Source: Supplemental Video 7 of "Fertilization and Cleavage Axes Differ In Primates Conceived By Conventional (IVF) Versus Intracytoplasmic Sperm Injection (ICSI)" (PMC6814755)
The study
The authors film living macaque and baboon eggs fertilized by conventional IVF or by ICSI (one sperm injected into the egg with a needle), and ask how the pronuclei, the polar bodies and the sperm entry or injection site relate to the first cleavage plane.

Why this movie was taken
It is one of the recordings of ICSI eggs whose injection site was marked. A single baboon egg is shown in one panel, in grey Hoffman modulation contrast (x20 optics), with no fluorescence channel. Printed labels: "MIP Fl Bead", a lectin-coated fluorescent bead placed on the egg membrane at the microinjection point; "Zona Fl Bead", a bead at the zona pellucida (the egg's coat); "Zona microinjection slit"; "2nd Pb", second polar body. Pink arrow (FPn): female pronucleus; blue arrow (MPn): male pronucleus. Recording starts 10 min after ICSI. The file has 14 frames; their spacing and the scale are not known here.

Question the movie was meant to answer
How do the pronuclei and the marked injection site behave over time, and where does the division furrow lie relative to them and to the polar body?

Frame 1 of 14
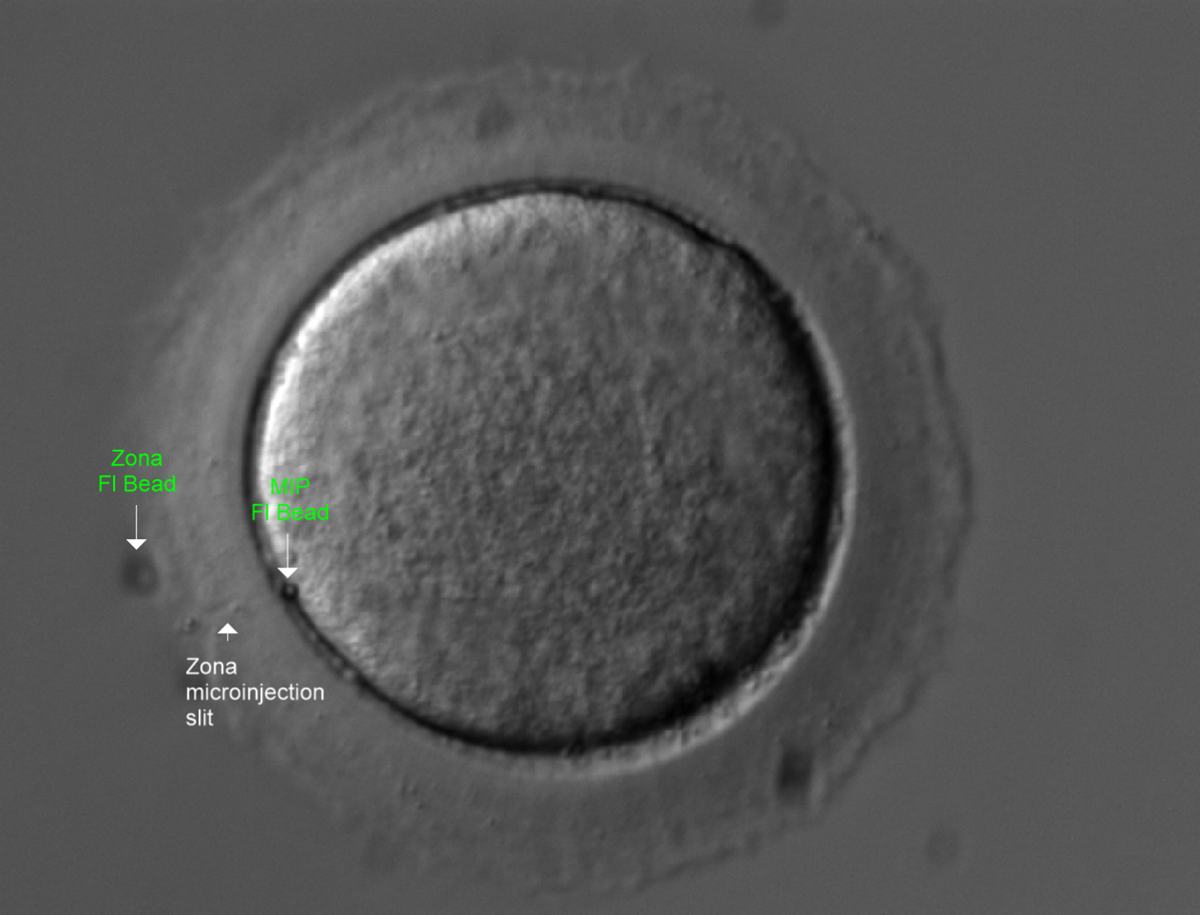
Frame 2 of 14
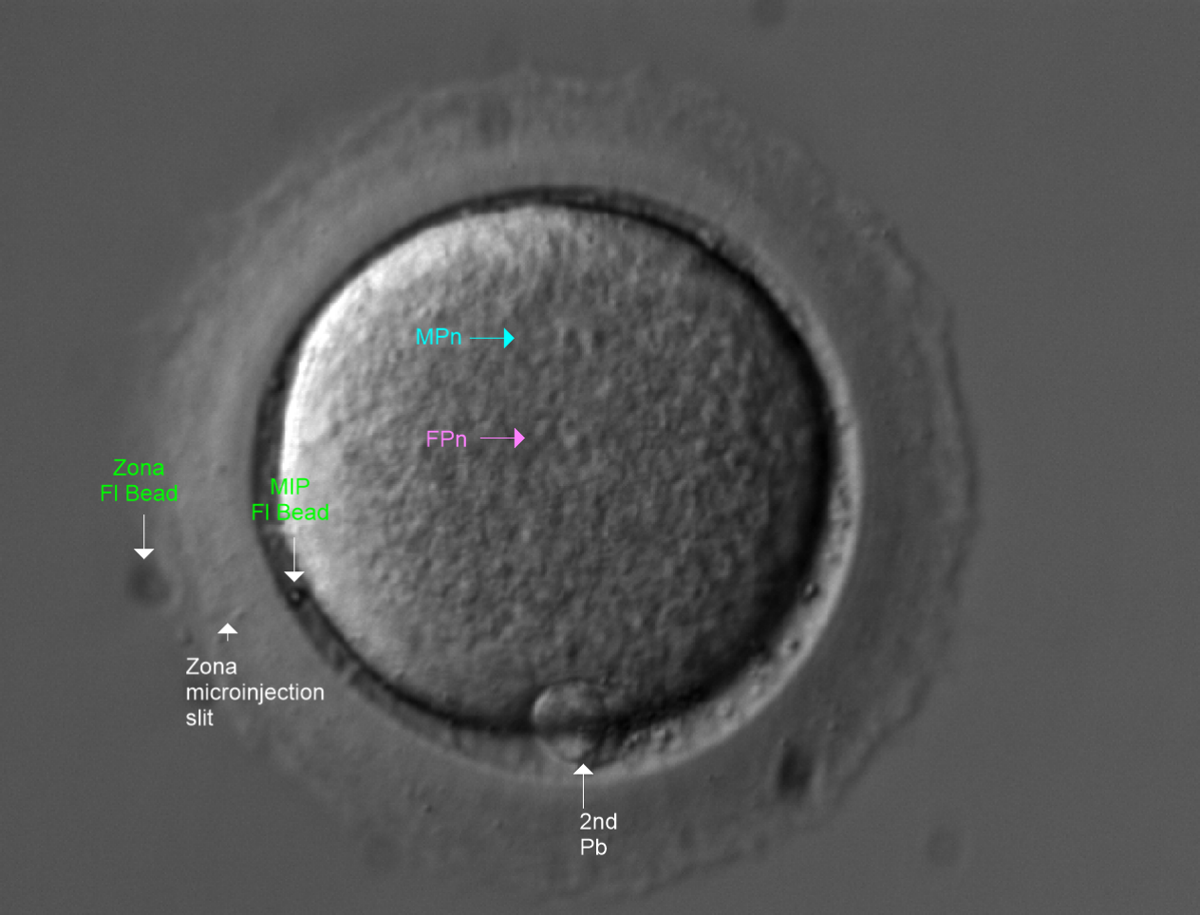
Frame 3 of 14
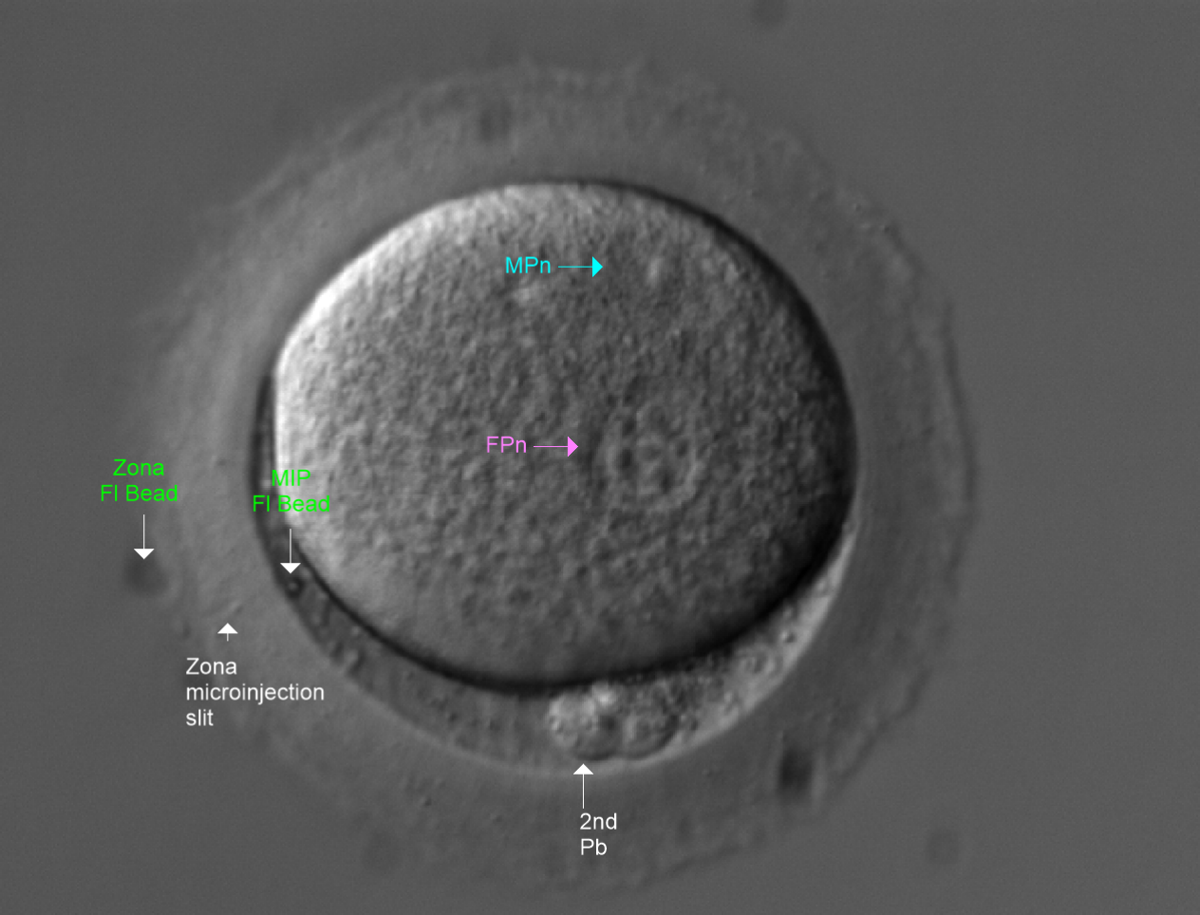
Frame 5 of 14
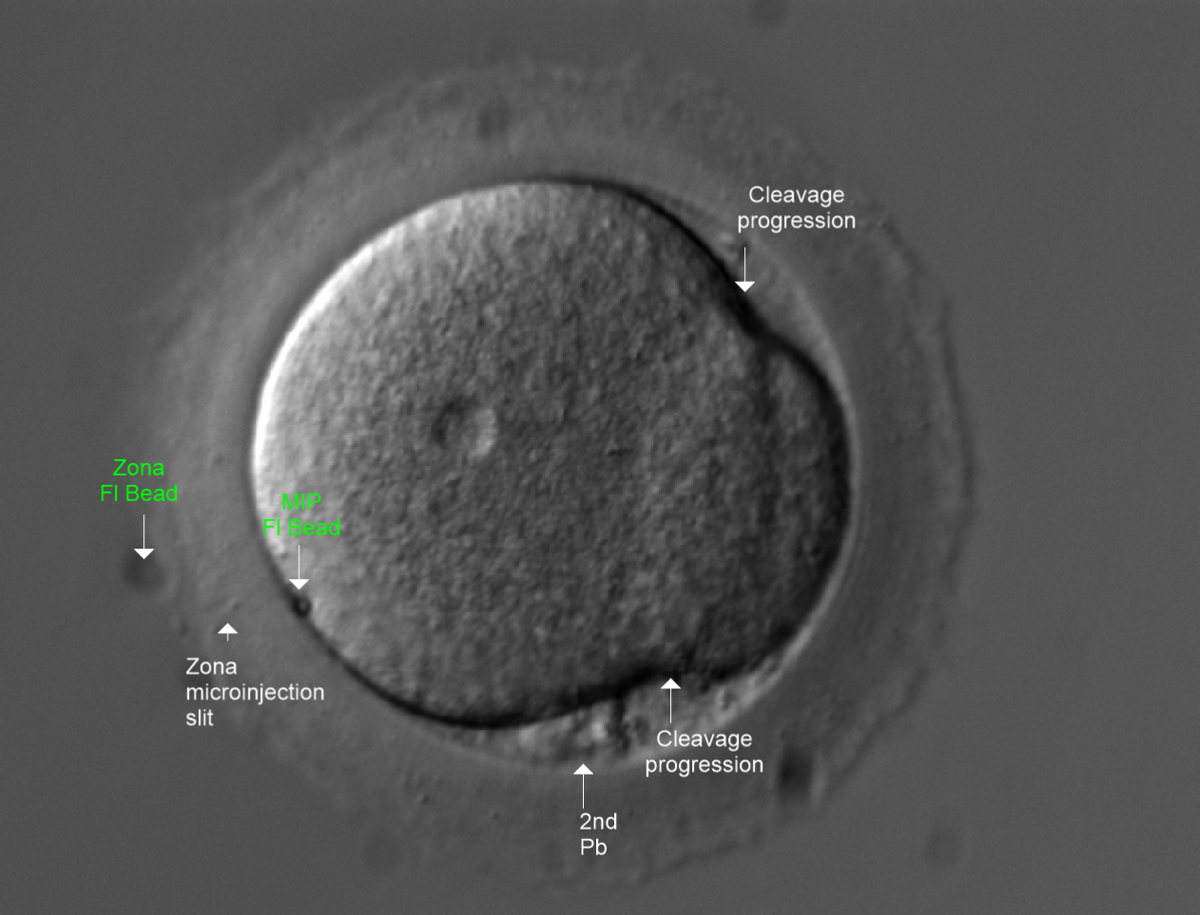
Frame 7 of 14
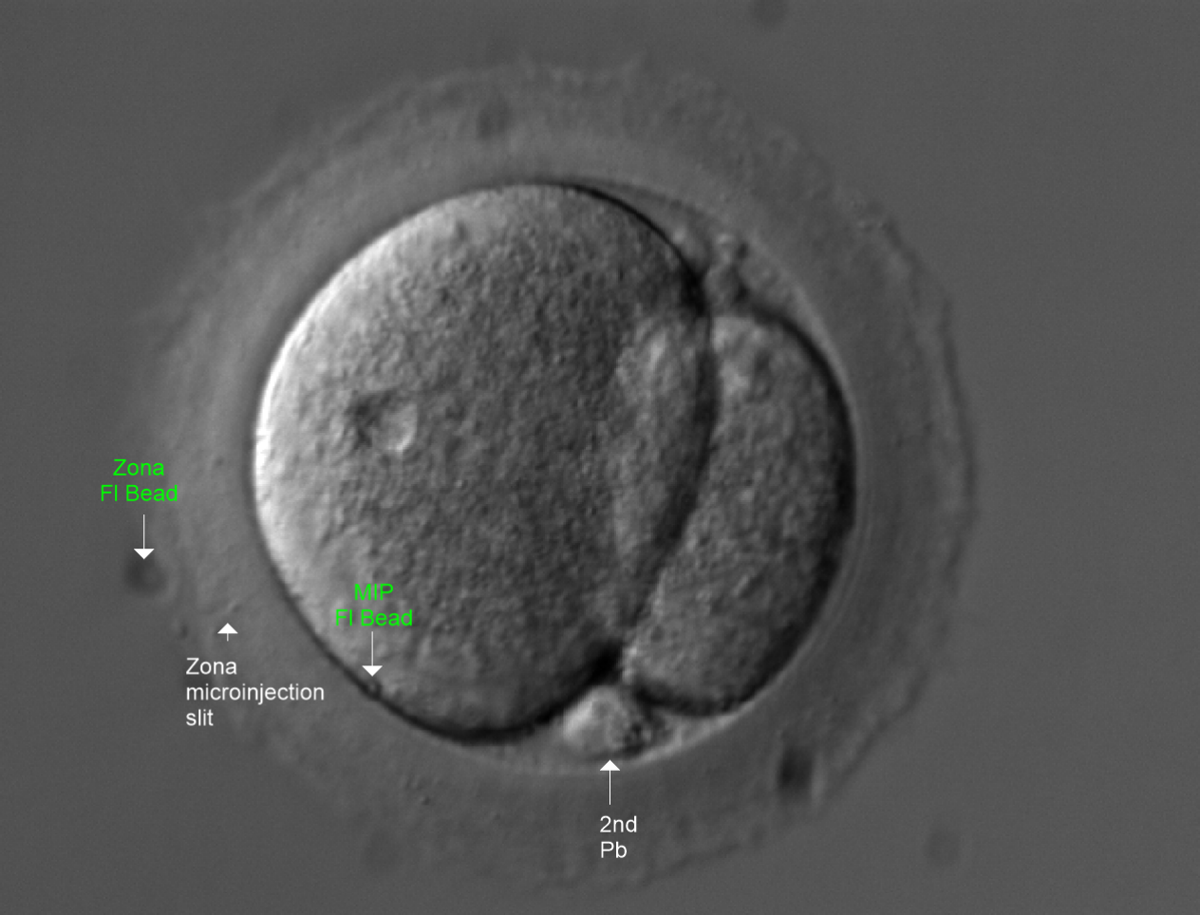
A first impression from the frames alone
The pronuclei sit off-centre, toward the future small blastomere, before the furrow forms off-centre on that side. Seen: at frame 2 the labelled pair lies near the egg's midline. By frame 3 the round female outline and the faint body at the male arrow both lie to one side, roughly a third of a radius off-centre by my eye estimate. The first furrow (frames 4-5) then forms further out on the same side and runs roughly parallel to the line joining them. Established: the anaphase spindle sets the furrow position. Inference: pronuclear eccentricity may predict the unequal first cleavage and its plane better than the injection site does. My notes called the female pronucleus roughly central and did not make this link.

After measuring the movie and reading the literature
Off-centre pronuclei before an off-centre first cleavage
In this one baboon egg the two parental nuclei do sit on the side where the small daughter cell later forms, but the paper already shows this, and in the three other dividing eggs filmed, how far off-centre the nuclei lay did not match how unequal the division was.

The test that came out against the idea first: across four dividing eggs, how far off-centre the pronuclei lie does not track how far off-centre the furrow lies. Tests of cause (z-stacks, a spindle marker, moving the pair) cannot be run on these files.

Primate eggs inherit their division centre from the sperm, and the male pronucleus tends to stay near the egg surface. A first reader noted that in this injected baboon egg the pronuclei lie toward the future small cell, and proposed that their eccentricity predicts how and where the egg divides.

The observation holds, in 1 of 1 egg. In frame 2 the pair lies 0.05 egg radii from the midline parallel to the later furrow; in frame 3 it lies 0.31 radii toward the future small cell, the female at 0.37 and the faint male at 0.26. The furrow forms at 0.62 on the same side, about 10 degrees from the line joining the pronuclei.

Frame 3 is not the last view. Figure 4A shows the same egg at 11 h and 24 h, before envelope breakdown. The pair is still on the furrow side, at 0.55 and 0.48 radii. The line joining the pronuclei, however, is now 36 and 48 degrees from the furrow, so the near-parallel alignment did not last. The caption's "tumbling" fits this.

Three other movies reach division. The sign of the offset agrees in all three, marginally in two. The size does not: in Video 4 the pair is at 0.53 but the furrow at 0.11; in Video 6 the pair is at 0.09 but the furrow at 0.44. In Video 5 total eccentricity is 0.69 but cleavage is near-equal. The correlation is -0.30 or 0.03, depending on the view of the main egg. Four projected eggs cannot settle it, but they give the rule no support.

The paper already says most of this: eccentric cortical pronuclei, an asymmetric furrow near them in this very egg, unequal cleavage, no passage through the injection site, and the pronuclear long axis as a predictor of cleavage progression. Table 2 has unequal cleavage in 12 of 19 radial and 22 of 37 para-tangential eggs, so pair orientation alone does not explain inequality either. In mouse, mis-positioning pronuclei was already reported as sufficient to perturb the first division's symmetry (PMC4725770). Human work scores pronuclear axis against cleavage plane (PMC13221487).

Verdict: real, but in the source paper. Seen: pair and furrow on the same side. Untested: that one caused the other. The likeliest cause, by inference, is an off-centre spindle built where the pair sat; the caption's female site and the paper's usual male site disagree on which pronucleus marked it.

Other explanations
Probabilities are not exclusive; none is proved. 1) Spindle axis, not pair position, sets inequality (the authors' view: a para-tangential pair gives a radial spindle and an unequal cut). For: Videos 4 and 5 are strongly eccentric yet near-equal; Fig. 5 and the legend of Suppl. Fig. S3. Against: Table 2 gives unequal cleavage in 12/19 radial and 22/37 para-tangential eggs, so pair orientation hardly separates them; and Fig. 4A labels this unequal egg radial. About 40%. 2) Spindle or chromosomes shift after envelope breakdown, by streaming. For: Video 6 divides off-centre from a nearly centred pair; the authors suggest re-orientation. Against: no marker, untested. 25%. 3) Projection or egg-shape artefact: a tilted furrow, or contraction moving the centre. For: single plane, flattened outline in frame 3, overlapping cells in Video 4. Against: 0.3 R or more along the normal at three times; clearly unequal cells. 10%. 4) Chance same-side match: half expected in one egg; 1 in 16 for four of four signs, weaker because two are marginal. 20%.

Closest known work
Nearest: PMC6814755 (source, opened): same egg, same link of pronuclei, off-centre furrow and unequal cleavage; no quantitative offset test found. PMC4725770 (opened, passages): mouse zygotes; mis-positioning the pronuclei with cytochalasin D, washed out before NEBD, is described as sufficient to perturb symmetry of the first division. This is the causal form of the reader's idea, in mouse, by drug. PMC13221487 (opened, passages): human zygotes; cleavage plane scored as aligned or not with the last pronuclear axis, related to live birth; blastomere size left for future study. PMC11286845 (title seen only in that reference list, not opened): zygotic spindle orientation and human cleavage pattern. Left as new: only the numerical offsets in four eggs, which give no positive result.

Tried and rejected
Outline shift as the cause of the sideways offset (rejected). Frame 3 as the final alignment (rejected: Fig. 4A2 at 24 h is about 38 degrees different relative to the furrow). Eccentricity as a general predictor (no support in Videos 4-6). The small streak right of centre in frames 4-5 as a spindle or midzone: cannot be identified without a marker, not used. Automatic furrow detection in frame 4 was unreliable; frame 4 labels and frame 5 ingressions placed by eye were used and agree (0.64 and 0.62 R). The frame 5 automatic upper point (761, 334) lay about 27 px from the by-eye one. Sphere-cap volumes in a check assume a flat cut and are not used as a finding. Videos 1 and 8 were not opened; Video 8 (parthenogenote and androgenote) would have been a useful contrast, but the opening limit was used.

